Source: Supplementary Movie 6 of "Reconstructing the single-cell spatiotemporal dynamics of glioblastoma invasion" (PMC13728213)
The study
The authors grow patient-derived human glioblastoma cells in mouse brain, keep 300 µm brain slices alive in culture, film them by confocal microscopy for days, and track tumour cell shape and movement.

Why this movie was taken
It compares two ways of preparing slices. Left panels ("Transplantation on slice"): tumour cells put onto healthy mouse brain slices. Right panels ("PDCX slice"): slices cut from mice whose tumours grew in the brain after cell injection. Top row, patient line U3013MG (proneural); bottom row, U3180MG (classical). No drug is mentioned. Green, GFP in tumour cells; red, tomato lectin-DyLight 594, which labels vessel endothelium and microglia/macrophages. Images are projections of z-stacks (10x objective). Each panel has its own clock: left 1.0 to 149.0 h; top right 0.8 to 107.2 h; bottom right 1.7 to 119.4 h. The same frame is therefore not the same time in all panels. The listed 0.93 h interval does not fit all the clocks; no scale bar.

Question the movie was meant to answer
Do tumour cells look and behave alike in the two preparations, in shape, movement and position in the tissue?

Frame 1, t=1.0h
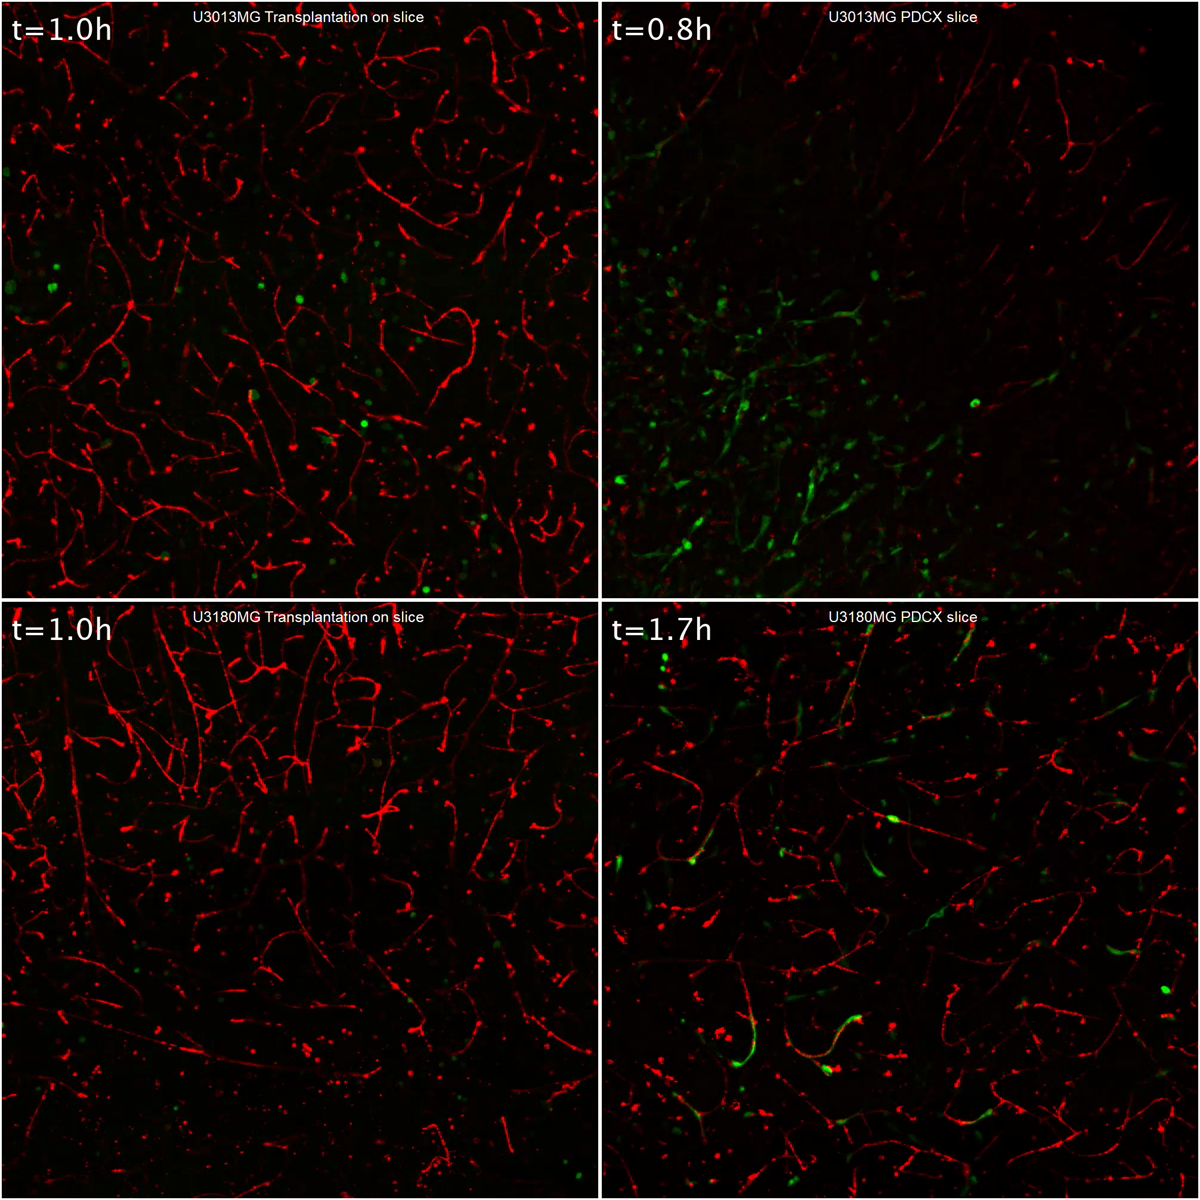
Patient-derived glioblastoma cells are living here in mouse brain tissue that is no longer perfused but keeps its cells and vessel scaffold. In patients and xenografts, such cells invade singly, pulling themselves through neuropil or along axon tracts and the outer walls of vessels. The experiment asks whether cells newly placed on a healthy slice adopt the shapes, movement and positions of cells that invaded the living brain before slicing.

At the start the preparations differ sharply. Transplanted cells of both lines are sparse, small, rounded GFP-positive bodies without visible processes, as expected of dissociated cells that have barely attached; U3180MG is especially faint. They show no clear preference for the lectin-labelled vessels. In the PDCX slices, cells are already elongated and polarized. U3013MG forms a dense population of spindle-shaped and branched cells that thins into tissue with few tumour cells, probably an invasion margin; many lie away from labelled vessels, though lectin signal is weak there. U3180MG cells are scattered, and several follow vessels closely, some bending with them, which suggests perivascular growth, although projection can overlay cells at different depths. The compact lectin-positive spots between vessels are probably microglia or macrophages, or vessels cut across. Movement cannot be judged yet.

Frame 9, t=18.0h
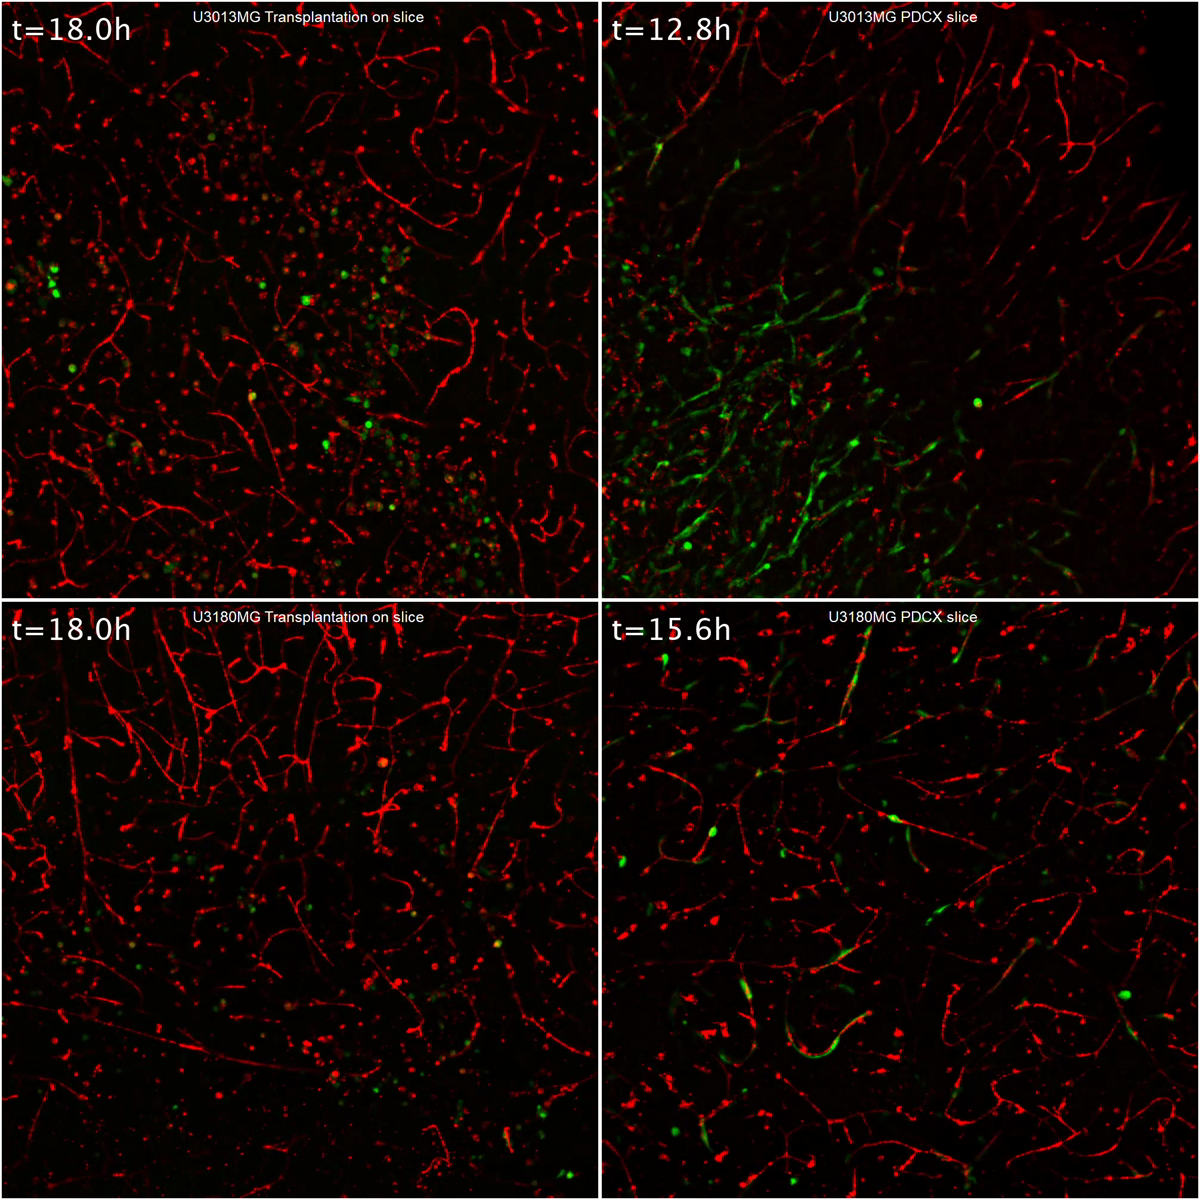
The two preparations are diverging: resident xenograft cells are already migrating, while almost all transplanted cells have still not polarized. In the U3180MG PDCX slice, cells slide along vessels. One climbs the straight limb of its hooked vessel by about 14 h and then draws into a compact body, and cells on the neighbouring curved vessel shift position yet keep its curve. This strengthens the perivascular reading, probably with the vessel wall and its matrix serving as a track. Away from labelled vessels, a bulb-shaped cell extends a process toward a vessel branch point and its body follows by about 14 h, so a process can reach a vessel before the body does. U3013MG PDCX cells lengthen into a meshwork of roughly parallel streams, mostly without a labelled vessel alongside. Lectin signal brightens in that slice too, so the stronger GFP need not mean more cells.

Round lectin-positive bodies gather around the transplanted cells. Near U3013MG cells their density more than triples by 18 h, and near U3180MG cells it nearly doubles, with little change elsewhere in the same slices, so slow label penetration alone cannot explain it. Some also carry GFP. Microglia or macrophages may be gathering and engulfing damaged cells, but lectin binding to tumour cells, or cells settling into the imaged depth, could look the same.

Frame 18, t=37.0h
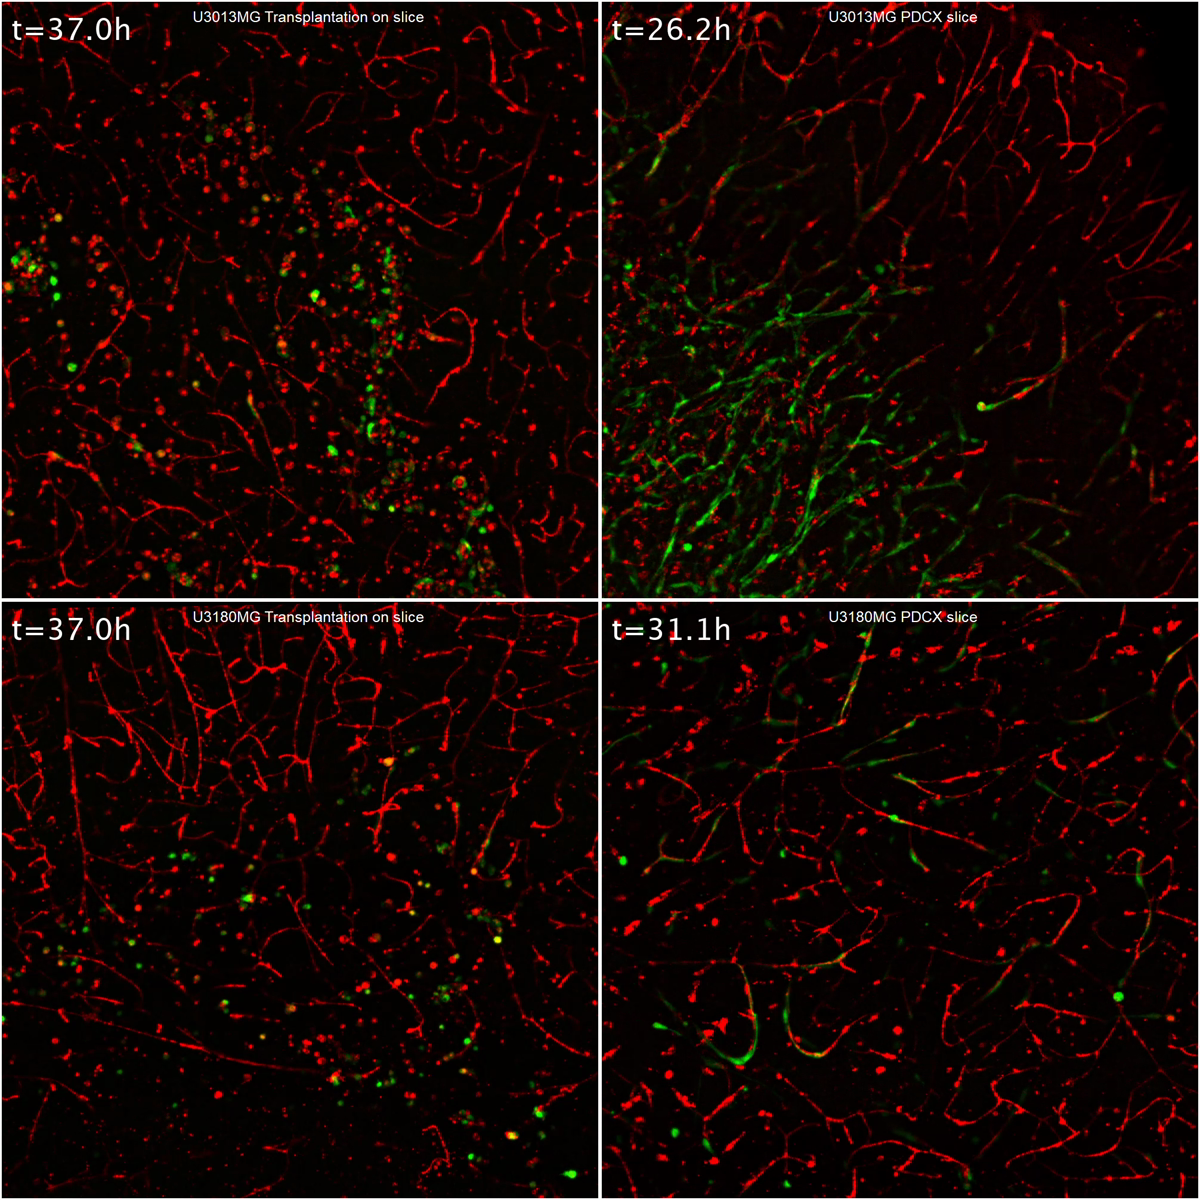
Transplanted cells are starting to associate with one another and a few briefly polarize, while xenograft cells keep using the tissue as a track. The scattered U3013MG transplant condenses into clumps and a rough string, with GFP-positive cells mixed among lectin-positive round bodies. Cell–cell adhesion, limited crawling or collection by phagocytes could each produce this. Most cells stay round, but a few become spindles or wedge-shaped cells between about 22 and 32 h and are lost into the string by 37 h, so some can build protrusions without yet sustaining them. Another lies stretched beside a vessel. More transplanted U3180MG cells become detectable, also round; brighter GFP suggests some remain viable, but does not prove proliferation.

In the U3180MG PDCX slice, the cell that climbed its vessel limb appears to turn back after about 16 h, re-elongates and glides down into the bend by about 26 h, where it meets a second cell and curves with the wall. The vessel thus appears to guide path and shape without fixing direction. The slice does not drift measurably, so this is cell movement. The bulb-shaped cell stops against the vessel branch point and rounds up by 31 h. U3013MG PDCX cells thicken their meshwork without a clear advance of the dense margin. Beyond it, GFP comes to join a round cell to a vessel that already carried tumour GFP, through its own process or a neighbour's.

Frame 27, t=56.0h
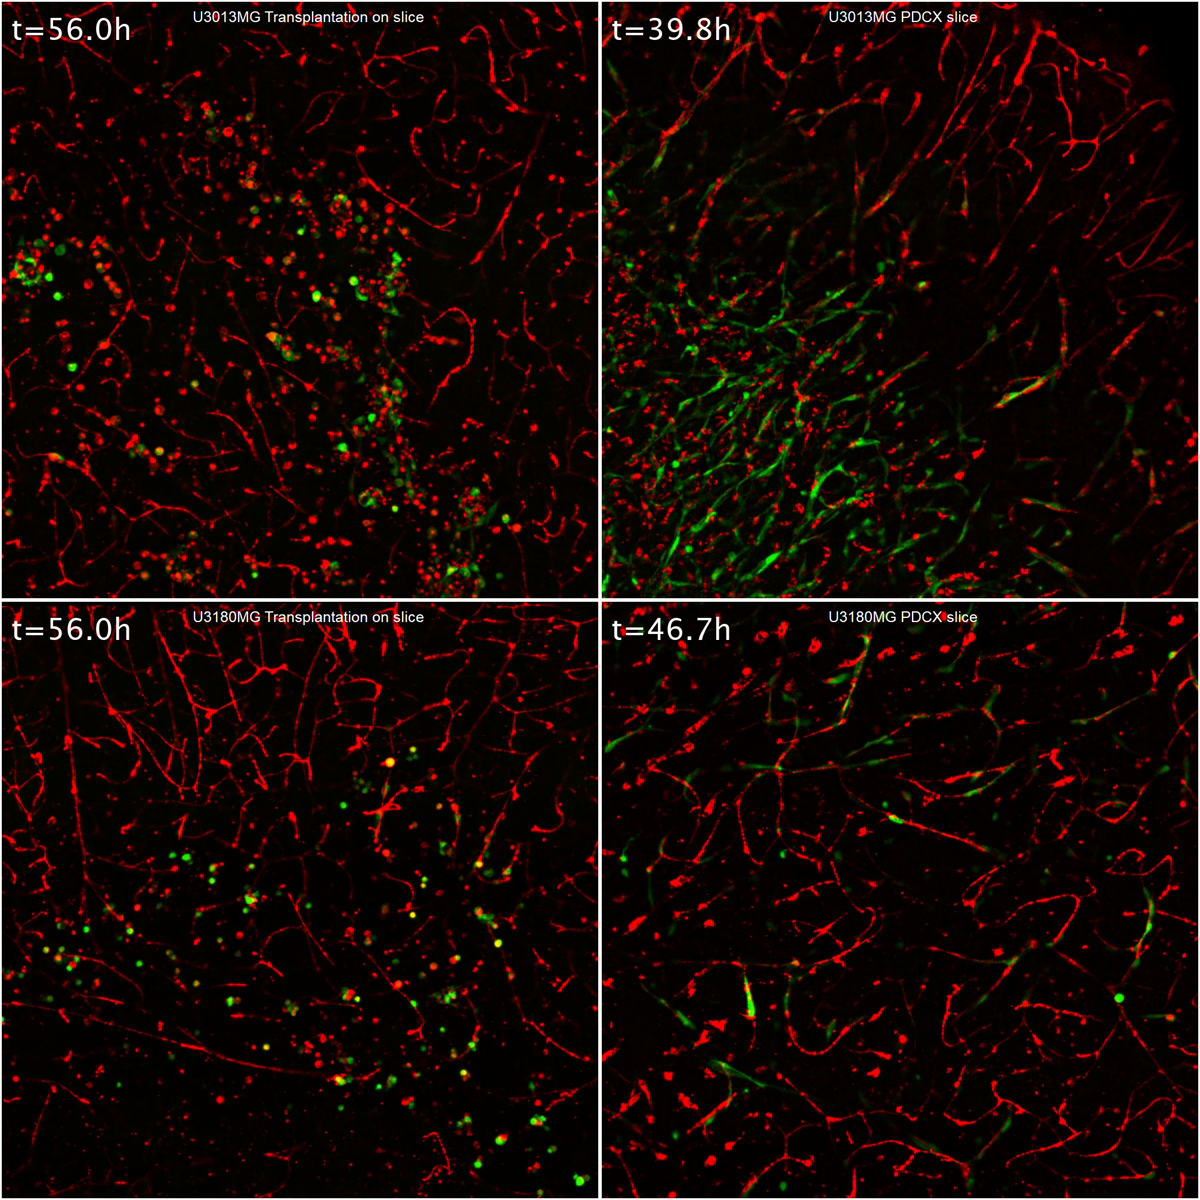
Xenograft cells are now changing tracks and redistributing, while transplanted cells draw together without becoming invasive. In the U3180MG PDCX slice, the pair in the hooked bend parts between about 33 and 40 h. A bright spindle climbs the straight limb again and stays on it to 47 h, probably the same cell on its third pass along this vessel, so perivascular movement here is shuttling more than steady outward travel. Other GFP leaves the bend on the far side, and elongated cells appear there in other directions, with little labelled vessel beside some. Vessel guidance therefore seems reversible, as cells probably release wall contacts and enter neuropil or follow unlabelled tracks. The cell that rounded up at the vessel branch point stays put, so not every resident cell is migrating.

Beyond the dense U3013MG PDCX margin, the round cell with a tail becomes a spindle displaced along its vessel, strengthening the perivascular reading. The meshwork keeps rearranging into separate, roughly aligned spindles, but its edge does not clearly advance.

The U3013MG transplant's string gradually resolves into compact clusters mixed with lectin-positive bodies. This fits tumour-cell adhesion or phagocyte gathering. U3180MG transplants remain mostly round, singly or in small groups, and more are detectable, though proliferation is still unproven.

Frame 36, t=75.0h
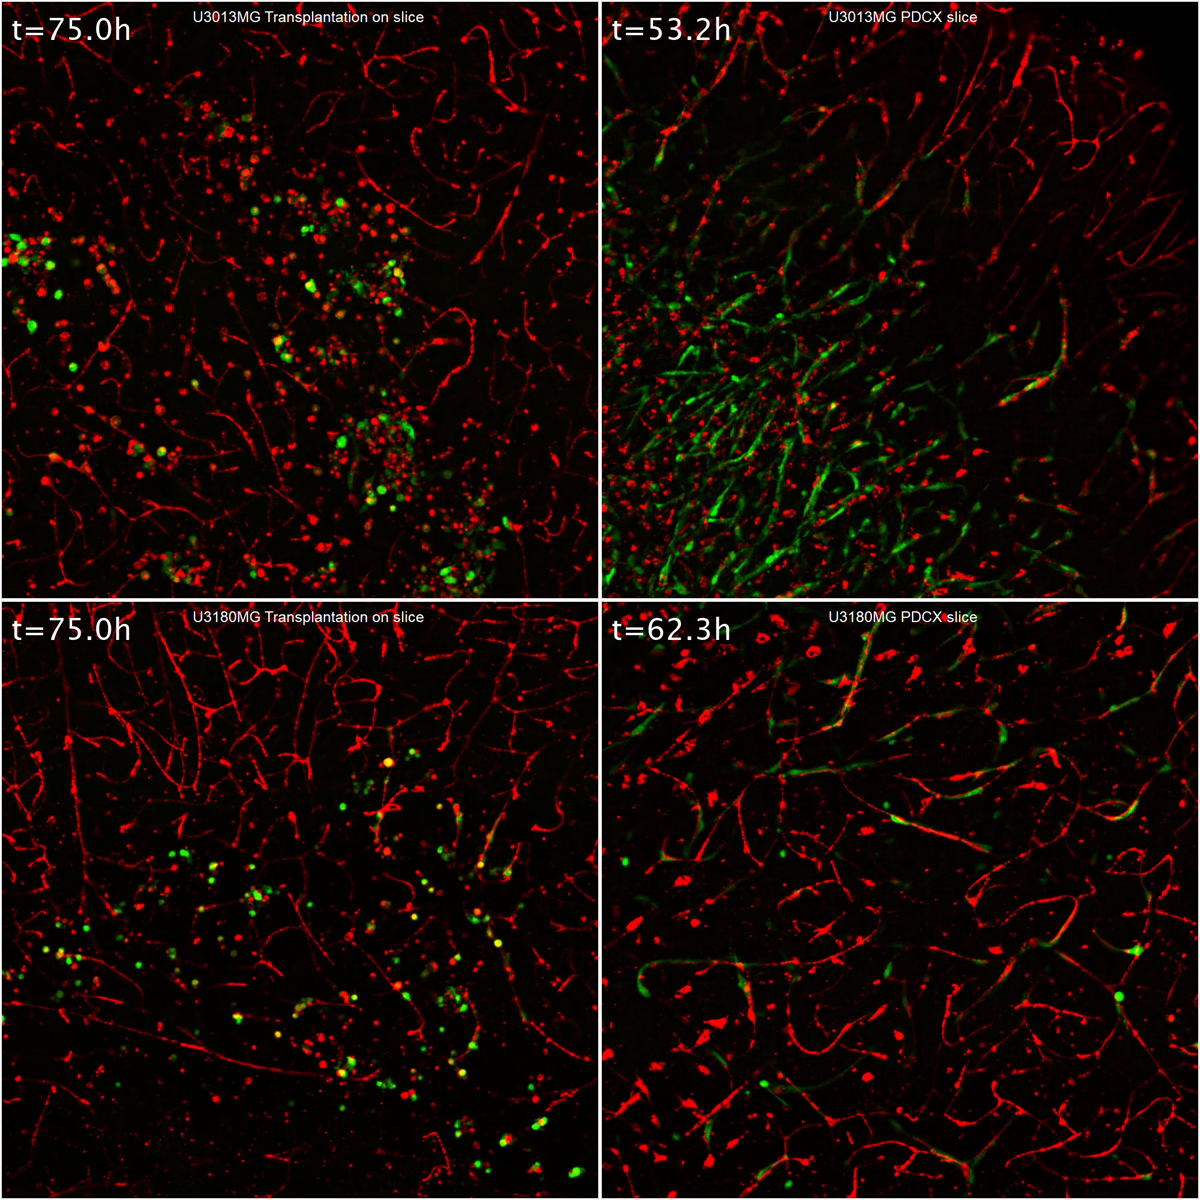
Transplanted U3013MG cells are consolidating into compact aggregates, whereas xenograft cells keep travelling through the tissue. One stretch of the old U3013MG string rounds up by about 68 h: GFP-positive cells lie mainly around its edge, with many lectin-positive bodies inside. Tumour-cell cohesion, perhaps around phagocytes or damaged lectin-binding cells, could produce this arrangement. A few cells at and beside its rim are already drawn out into spindles at 68–75 h. U3180MG transplants barely move and remain mostly round, but their GFP now overlaps vessels about twice as often as chance, so round cells may be settling on or spreading along walls. Some carry both signals, leaving engulfment and lectin uptake by tumour cells unresolved.

Beyond the dense U3013MG PDCX margin, the bright spindle stays on its vessel while GFP strengthens around the bend and on the next limb, which already carried some by about 26 h; this is probably another cell rather than the spindle lengthening. GFP in the sparsely occupied tissue grows relative to the core, although the dense margin still does not clearly advance. In the U3180MG PDCX slice, the bright limb spindle leaves or dims, and a curved cell appears at a vessel bend nearby. Another spindle slides down to a vessel junction and compacts there after about 57 h into a short, branched body, probably reorienting between two routes; no division is visible. The round cell beside it stays put.

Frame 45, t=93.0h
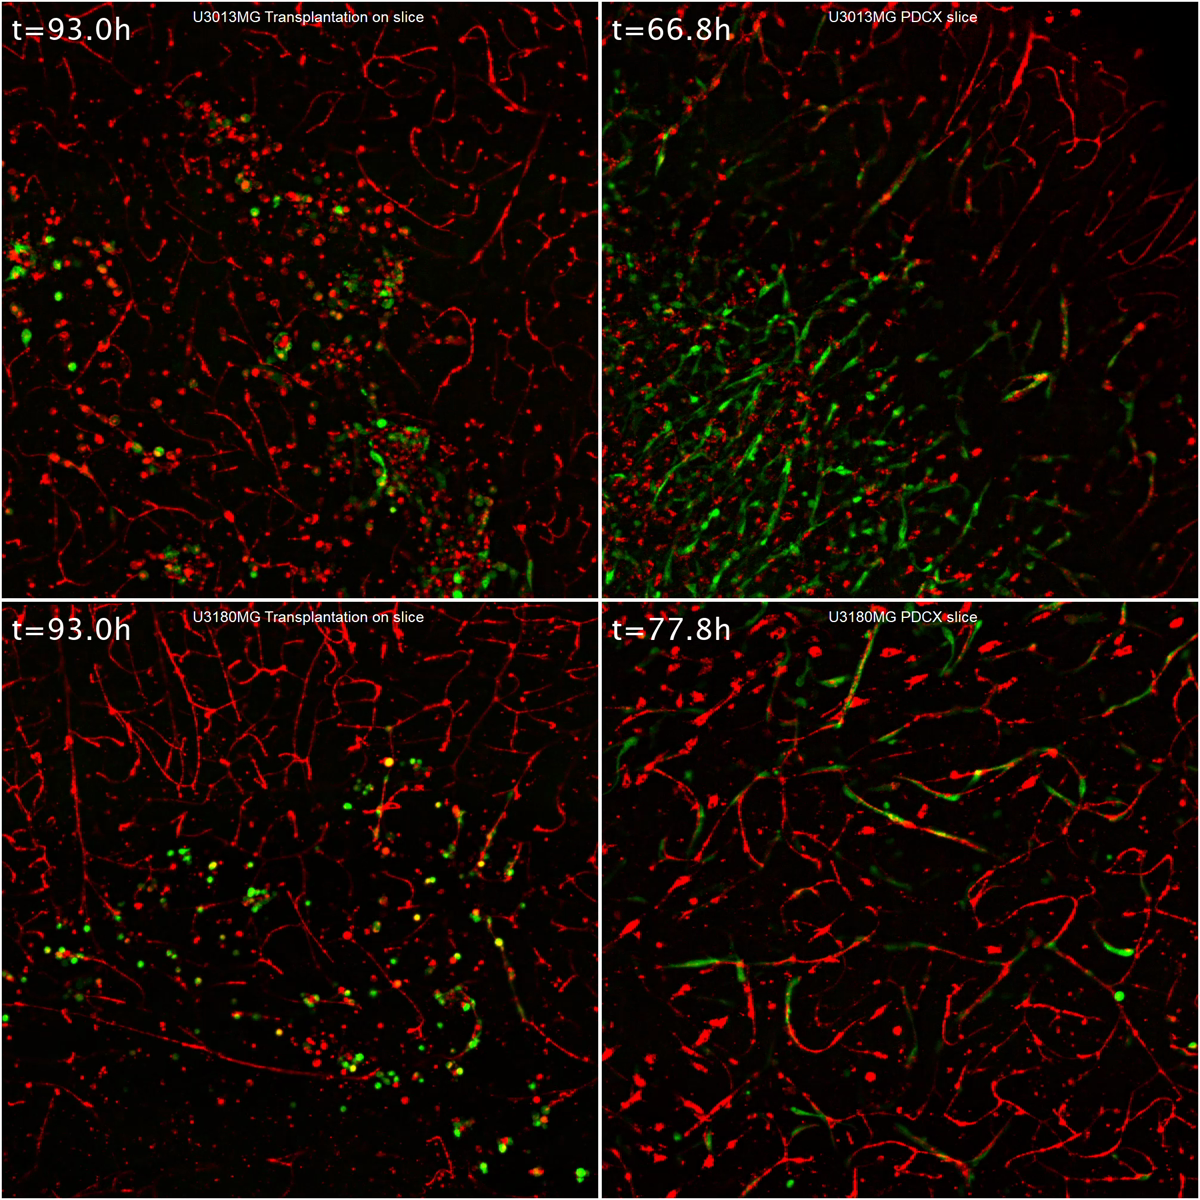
More transplanted cells are polarizing, days later than the resident xenograft cells. In the largest U3013MG aggregate, a GFP-positive cell is drawn out with fine processes by about 85 h and is a long, stretched body by 93 h; other elongated cells lie along the rim. Such cells have probably gained enough adhesion and cytoskeletal traction to crawl, so the line's invasive shape may be delayed rather than lost. In the U3180MG transplant, GFP lengthens along several vessels, in one case away from a round cell that stays anchored, while most other cells stay round and in place.

In the U3180MG PDCX slice, a hooked cell leaves its bend by about 67 h and becomes a straight spindle farther along the limb. The compact cell at the vessel junction re-extends as a crescent along a thin side branch, which supports retraction, choice of a new branch and renewed extension. The round cell beside it remains fixed.

U3013MG PDCX spindles thicken and separate while staying aligned, and the dense zone begins to spread slightly, as its edge fills in and the sparsely occupied tissue beyond gains GFP. Beyond the margin, the GFP around the vessel bend separates into two stretches, perhaps two cells moving apart; no division is visible.

